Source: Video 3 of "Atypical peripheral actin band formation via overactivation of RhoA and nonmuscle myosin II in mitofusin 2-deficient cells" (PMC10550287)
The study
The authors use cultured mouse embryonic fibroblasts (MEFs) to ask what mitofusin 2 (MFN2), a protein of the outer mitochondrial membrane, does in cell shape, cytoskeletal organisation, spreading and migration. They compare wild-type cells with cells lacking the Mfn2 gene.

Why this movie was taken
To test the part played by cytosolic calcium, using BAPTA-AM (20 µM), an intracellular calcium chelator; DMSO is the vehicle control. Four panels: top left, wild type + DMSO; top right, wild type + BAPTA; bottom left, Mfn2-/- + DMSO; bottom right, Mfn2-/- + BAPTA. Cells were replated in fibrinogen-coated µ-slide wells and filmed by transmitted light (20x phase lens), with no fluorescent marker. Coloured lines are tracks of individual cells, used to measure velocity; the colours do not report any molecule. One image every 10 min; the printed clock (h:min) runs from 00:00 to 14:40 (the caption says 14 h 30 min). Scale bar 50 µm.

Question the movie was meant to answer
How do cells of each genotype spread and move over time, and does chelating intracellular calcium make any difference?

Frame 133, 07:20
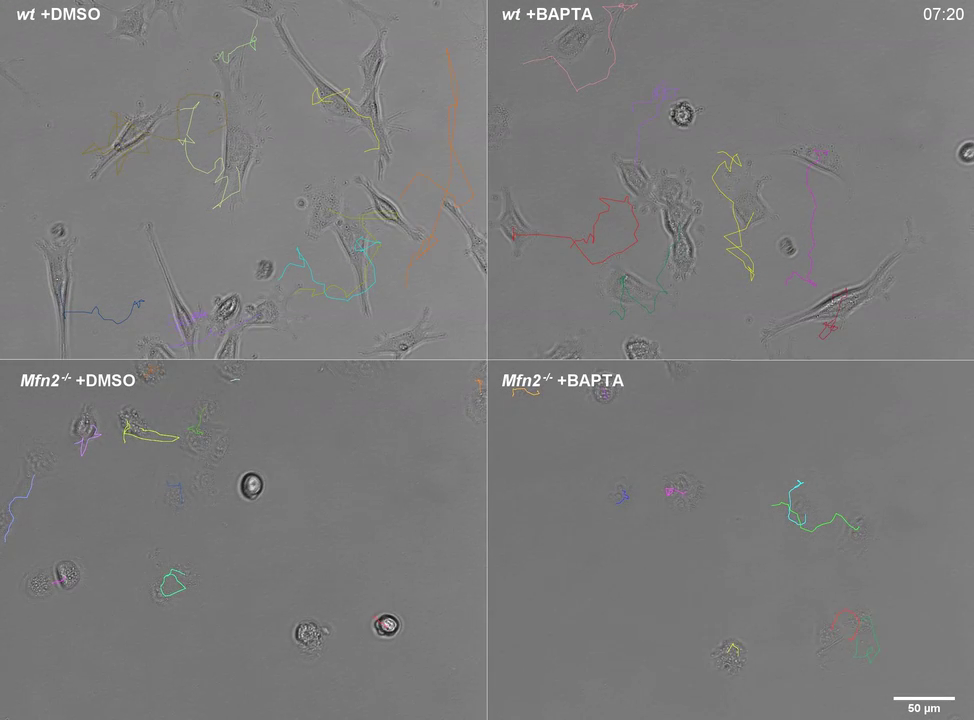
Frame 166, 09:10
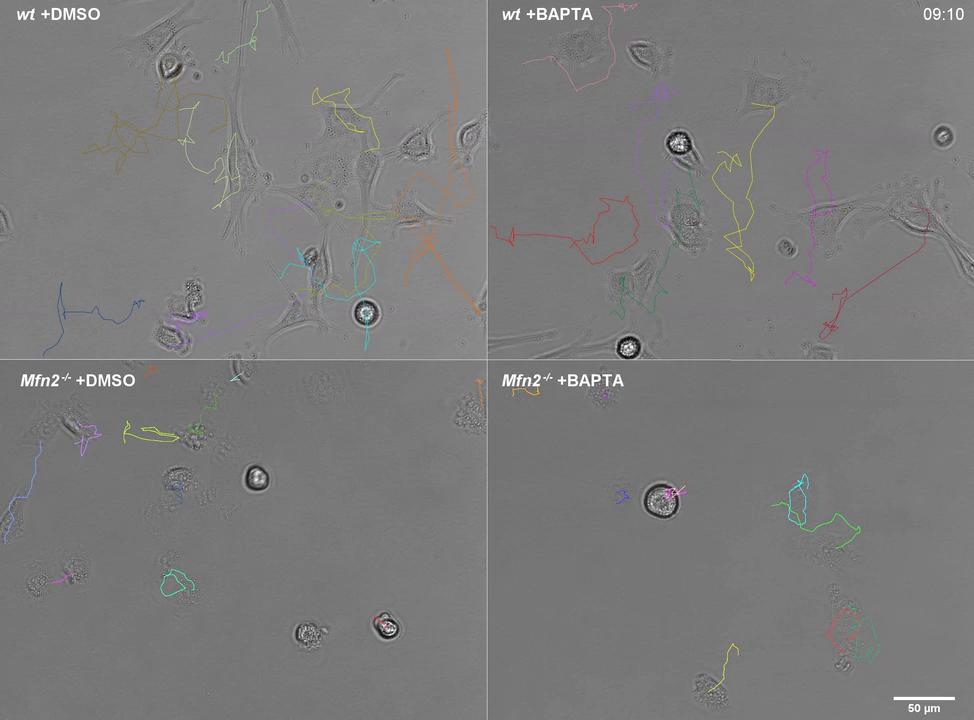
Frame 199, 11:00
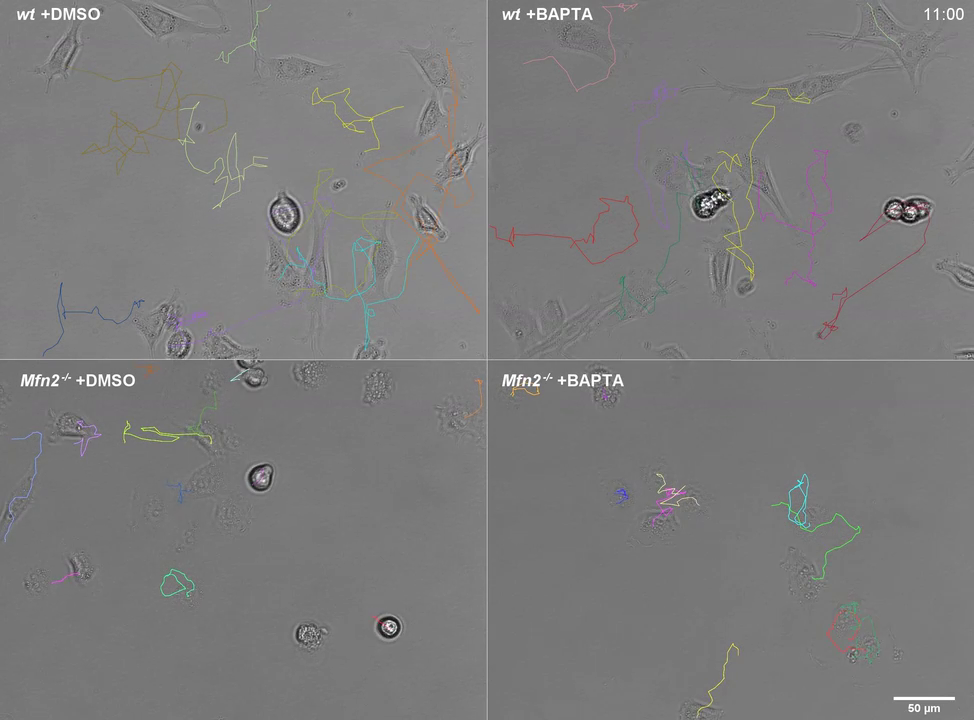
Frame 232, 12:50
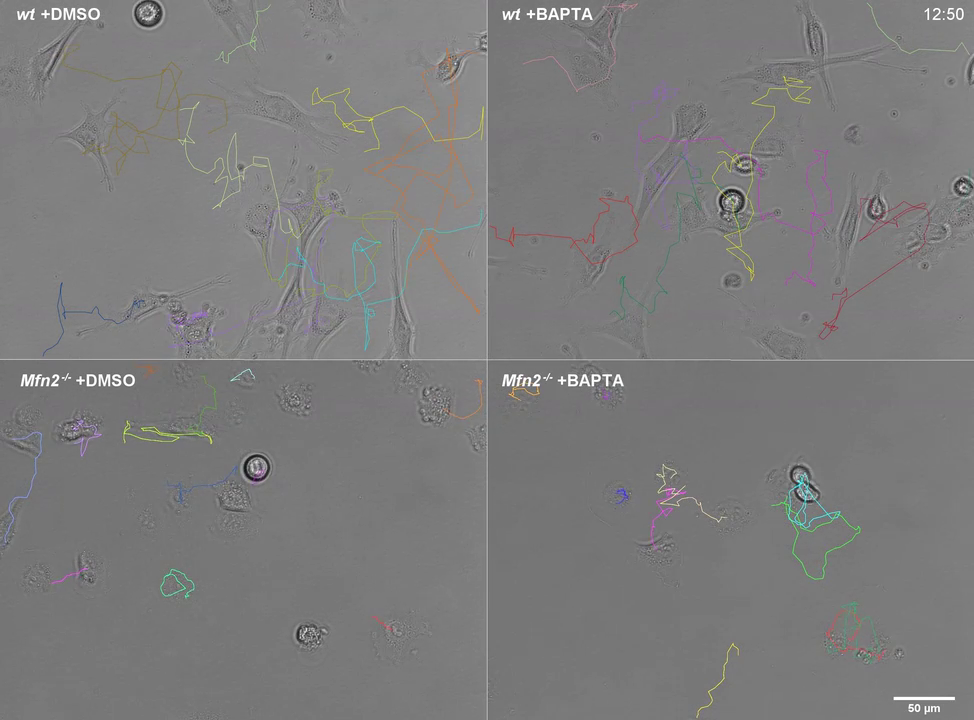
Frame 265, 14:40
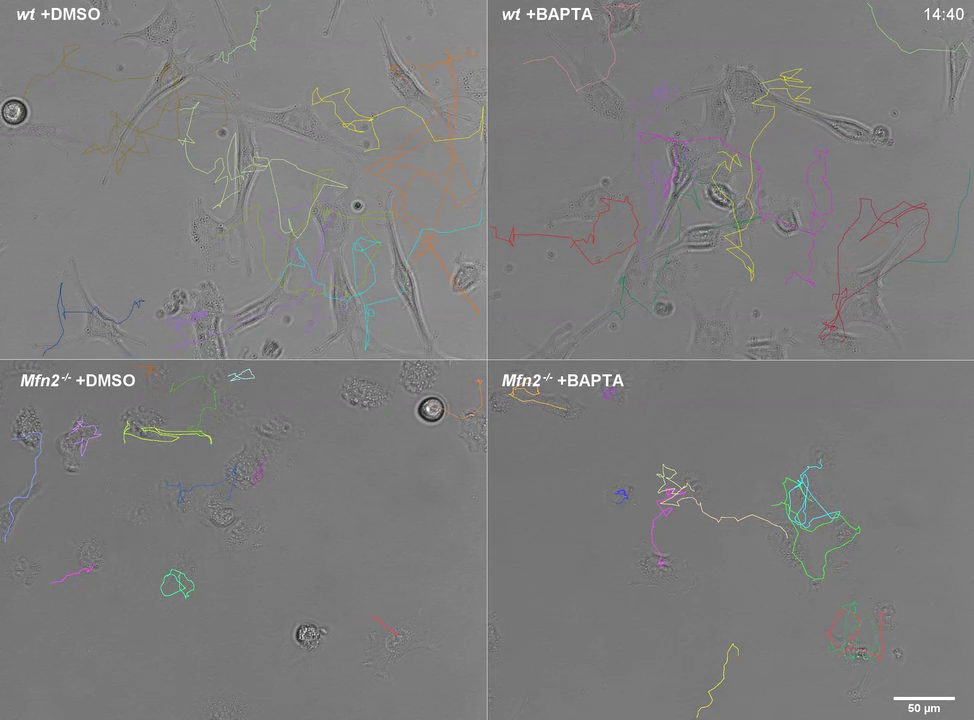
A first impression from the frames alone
Calcium buffering may slow post-division respreading in wild-type cells but not in knockouts. Seen: wild-type BAPTA doublets stay refractile for long periods, one from about 11:00 to 12:10 and another from 13:20 to 14:20. Wild-type DMSO pairs flatten in roughly 30-50 min. BAPTA-treated knockout pairs flatten within about 10-20 min (03:50 to 04:10, 12:50 to about 13:00, 14:00 to 14:10). Inference: wild-type readhesion may need a calcium signal that knockouts bypass, or knockout adhesion or contractility is set so that it never limits respreading. This genotype-by-drug difference is opposite in direction to a simple rescue. One wild-type BAPTA cell respread quickly (08:30 to 09:10), so the effect is not uniform, and crowding may matter.

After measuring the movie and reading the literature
Dividing Mfn2 knockout cells: BAPTA does not slow flattening
After dividing, all five BAPTA-treated mitofusin-2 knockout pairs flattened within 20 minutes, much like knockouts without the drug (6 of 8 pairs); whether the drug slows wild-type cells rests on six divisions in one field and is not established.

When a cultured fibroblast divides it rounds up, splits, and its daughters must re-adhere and flatten. The first reader saw wild-type daughters in BAPTA staying round for an hour or more while BAPTA-treated Mfn2 knockouts flattened in 10-20 min, and proposed a calcium-dependent step that knockouts bypass.

What is missing comes first. No other opened movie contains BAPTA, there is one field per condition, and nothing reports calcium or adhesion, so the mechanism is untested.

The images partly support the observation. The 13:20 doublet is a single division, flat by 14:30, on top of a spread cell. The right-hand doublet is two successive divisions of neighbouring cells, about 50 min each, and the central cluster cannot be resolved.

I scored furrow-to-flat time on shuffled, unlabelled strips. In wild type with BAPTA 5 of 6 divisions took 50 min or more, against 2 of 5 with vehicle (p=0.07; p=0.35 without ambiguous strips). Wild-type controls range from 10 to 90 min, with 8 of 35 at 50 min or more. Slowing is suggestive only.

Knockouts were not slowed by BAPTA: 5 of 5 divisions flattened within 20 min, timed by eye with labels visible, as did 6 of 8 with vehicle. The fast times therefore match the knockout baseline and need no drug effect.

Is that baseline faster than wild type? Pooled phase movies say so: 15 of 18 knockout against 14 of 35 wild-type control divisions within 20 min (movie-stratified p=0.0015). But the groups overlap, the main movie alone gives p=0.086, only 2 of 5 opened movies have the shorter knockout median, and Video 1 goes the other way (4 knockout divisions at 30-80 min against 4 wild-type at 10-30 min, with different optics). An automated rim measure found neither difference significant (WT+BAPTA vs WT p=0.42; WT vs KO p=0.20), though neighbours contaminate it. I claim no general knockout effect.

A drug-by-genotype test gave p=0.008, but it mixes blind and unblinded timing and ambiguous events. Crowding remains a rival for the longest events, although neighbour texture did not predict time in wild-type controls.

The source passages read do not mention respreading after division. Figure 3D plots BAPTA lowering wild-type and raising knockout velocity, so a general motility effect could suffice. The nearest opened paper shows oncogenic Ras speeding post-mitotic respreading. What remains new is small: a possible calcium-sensitive delay in wild type, needing matched-density replicates at 1-2 min intervals.

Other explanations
1. BAPTA slows adhesion and movement in wild type generally, not a post-division step. For: Fig. 3D plots WT velocity about halved (0.52 to 0.26 by eye). Not separately tested. About 30%.
2. Crowding or daughters landing on other cells. For: the 70- and 100-min events sit on other cells; median neighbour texture 0.29 in WT+BAPTA vs 0.16 in WT controls. Against: texture did not predict time in WT controls (rho -0.12, p=0.48). About 35% as main cause.
3. Overlapping divisions read as one doublet. Shown for the right-hand pair, likely for the central cluster; against, the 13:20-14:30 pair is one division.
4. Ordinary scatter. For: 4 of 35 WT controls reach >=60 min. Against: 5 of 6 WT+BAPTA events are >=50. About 30%.
5. Optical endpoint: large flat knockout cells lose phase contrast sooner without faster adhesion. For: Video 1, with different contrast, shows no faster KO. Against: in phase movies KO daughters visibly flatten. About 35%.
6. Toxicity or mitotic slippage under BAPTA: one WT+BAPTA cell stayed round about 110 min and flattened with no visible division (a check #47). One event only.
7. Unequal scoring: KO+BAPTA was timed by eye with labels visible, and the contrast filter passed only 1 of its 5 divisions to the strips.

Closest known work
Nearest opened: PMC7614879 (passages). Oncogenic Ras accelerates post-mitotic respreading in MCF10A, larger area within 10 min of anaphase; the abstract says the phenotype is reversed by inhibiting actomyosin contractility and mimicked by losing cell-substrate adhesion. Same: a genetic change altering contractility gives faster respreading in brightfield. Differs: human epithelium, Ras-ERK, no MFN2 or calcium. Left as new: only that a similar shift is seen in some Mfn2-/- MEF movies, and the unproven WT slowing with BAPTA.
PMC10550287 (opened): same cells and drug; velocity, post-plating spreading, RhoA/myosin; no post-division timing found.
PMC10104879 (listing only): integrin adhesion and lack of spreading during mitosis.
Searches in checks returned nothing closer; titles and abstracts only.

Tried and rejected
Dark-rim detector with linking: split tracks, missed low-contrast KO+BAPTA cells. First texture detector: no output, rewritten. Peak-contrast filter: under-samples KO+BAPTA (1 of 5 passed). Automated rim decay: contaminated by neighbours, and against both differences. Crowding as predictor in WT controls: null. Video 1 strips: KO endpoint not comparable, and direction opposite. Repeated frames: harmless.

